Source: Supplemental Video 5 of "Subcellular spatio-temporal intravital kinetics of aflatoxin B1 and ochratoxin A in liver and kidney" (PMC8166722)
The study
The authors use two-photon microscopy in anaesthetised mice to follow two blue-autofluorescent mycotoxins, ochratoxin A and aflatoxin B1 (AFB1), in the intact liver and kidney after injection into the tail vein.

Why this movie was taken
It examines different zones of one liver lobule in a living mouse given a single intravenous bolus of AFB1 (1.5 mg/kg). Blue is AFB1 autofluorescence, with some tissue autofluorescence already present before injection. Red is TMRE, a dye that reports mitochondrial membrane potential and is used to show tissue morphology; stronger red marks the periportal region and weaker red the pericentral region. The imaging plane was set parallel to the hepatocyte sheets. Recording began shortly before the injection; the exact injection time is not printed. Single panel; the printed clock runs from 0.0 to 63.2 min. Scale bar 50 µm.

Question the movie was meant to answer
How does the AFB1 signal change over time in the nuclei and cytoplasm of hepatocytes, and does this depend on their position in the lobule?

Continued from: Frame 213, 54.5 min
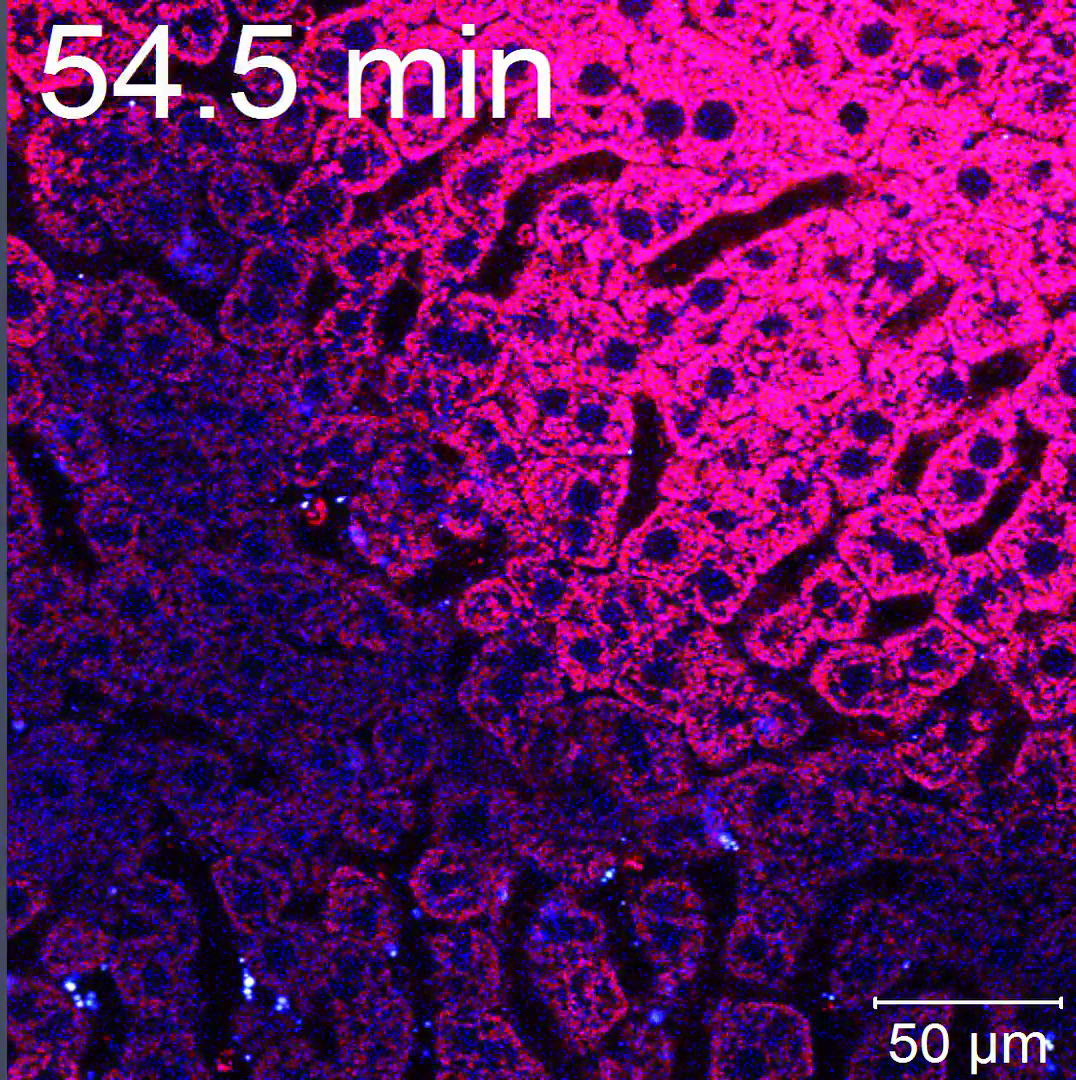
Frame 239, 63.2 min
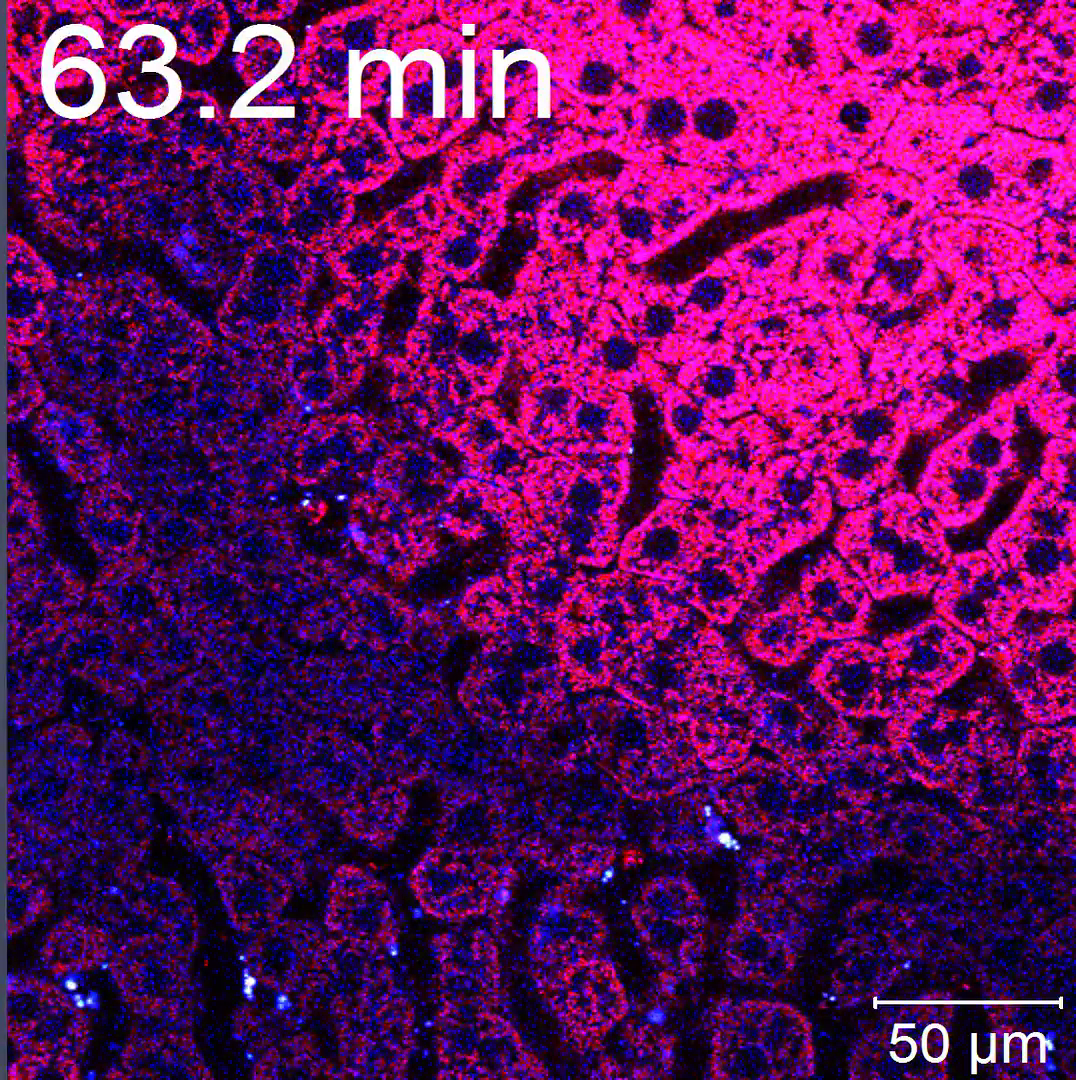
The hepatocytes are still losing AFB1 slowly as recording ends, with no second rise. Over these nearly nine minutes nuclei in all zones give up about a sixth to a fifth of their remaining gain. Periportal nuclei, including binucleate pairs, and pericentral nuclei and cytoplasm keep a faint excess over their starting level, about a fifth to a quarter of the peak, so little of the early zonal difference remains but clearance is unfinished.

Over the hour, then, periportal cells filled first and most strongly and began to unload from about 4 min, while pericentral cells were still filling; they peaked at 7 to 8 min, and both zones then cleared at a similar pace. Upstream extraction probably set the order. Loss of fluorescence does not mean loss of damage: from other work, DNA adducts form within 30 minutes in cultured hepatocytes, though mouse cells make fewer and repair them fast (PMC10567917), and this signal cannot count them.

The TMRE-positive body stays beside the mid-zone deposits, as a ring or crescent, so an adherent or resident cell now seems likelier than a briefly pausing one. Periportal TMRE stays strong and pericentral TMRE ends about a third higher than at the start, through dye redistribution or depth drift, so mitochondria show no obvious acute depolarisation.

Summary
In this lobule, hepatocytes drew AFB1 out of sinusoidal blood, let it enter their nuclei and then lost most of its signal. The first nuclei at the portal end began to brighten at about 0.5 min, and by 1.9 min periportal nuclei were about four fifths full, probably because these cells meet portal blood first and the lipophilic toxin crosses membranes easily. Uptake then swept downstream at an apparent 80 µm per minute: mid-zone nuclei doubled between 1.9 and 2.9 min, and pericentral nuclei and cytoplasm filled from about 2.5 to 7–8 min. Periportal cells began unloading from about 4 min, while pericentral cells were still filling. From about 9 min all zones cleared together, with a half-life near 25–30 min and no clear floor by 63.2 min, when about a fifth to a quarter of the nuclear gain remained. Falling blood supply, metabolism and export probably drove the loss. Bile canaliculi do not visibly fill at this magnification, but the original study is reported to have found rapid clearance into them (cited in PMC10567917). Periportal mitochondria retained TMRE, showing no obvious acute depolarisation. Lost fluorescence does not show that DNA adducts are gone.

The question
AFB1 rose within about a minute in periportal nuclei and cytoplasm, then fell over tens of minutes in both compartments. Position mattered during loading: periportal cells filled first and highest (1.9, 2.9 min), and pericentral cells peaked about five minutes later, their nuclei gaining roughly 70% as much as periportal nuclei at their respective peaks. In both zones nuclei started darker than cytoplasm and came to match or slightly exceed it (5.9, 8.9 min), so nuclear entry was not a periportal privilege. Clearance hardly depended on position (16.2, 34.5, 44.5 min). The movie answers clearly on order, direction and relative clearance rate, but less well on amounts: TMRE bleed-through affects periportal cytoplasm, saturation clips the periportal peak, depth shifts, bleaching has no control, and this is one lobule.

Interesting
1. Uptake spread downstream over minutes, although blood normally crosses a sinusoid in seconds, and periportal cells were already unloading while pericentral cells still filled. This could reflect upstream extraction approaching balance. Confidence: moderate. Varying dose or infusion rate, with a co-injected plasma tracer, would test it; extraction predicts that lower doses penetrate less far.

2. Clearance was similar along the lobule, although P450 enzymes are enriched pericentrally. Visible loss may be limited by exchange with blood or by export rather than by local P450 activity. Confidence: low to moderate, since metabolites may fluoresce too and bleaching is uncontrolled. Repeating the recording with P450 inhibited, at several imaging rates, would help.

3. Nuclei at 63.2 min are still brighter than at 0.0 min. Periportally this is what unfinished first-order clearance predicts; pericentrally a small retained fraction of bound AFB1 or metabolites is possible. Confidence: low, because noise and depth matter. Vehicle-injected controls, longer imaging and mass spectrometry of isolated nuclei, including DNA adducts, could identify it.

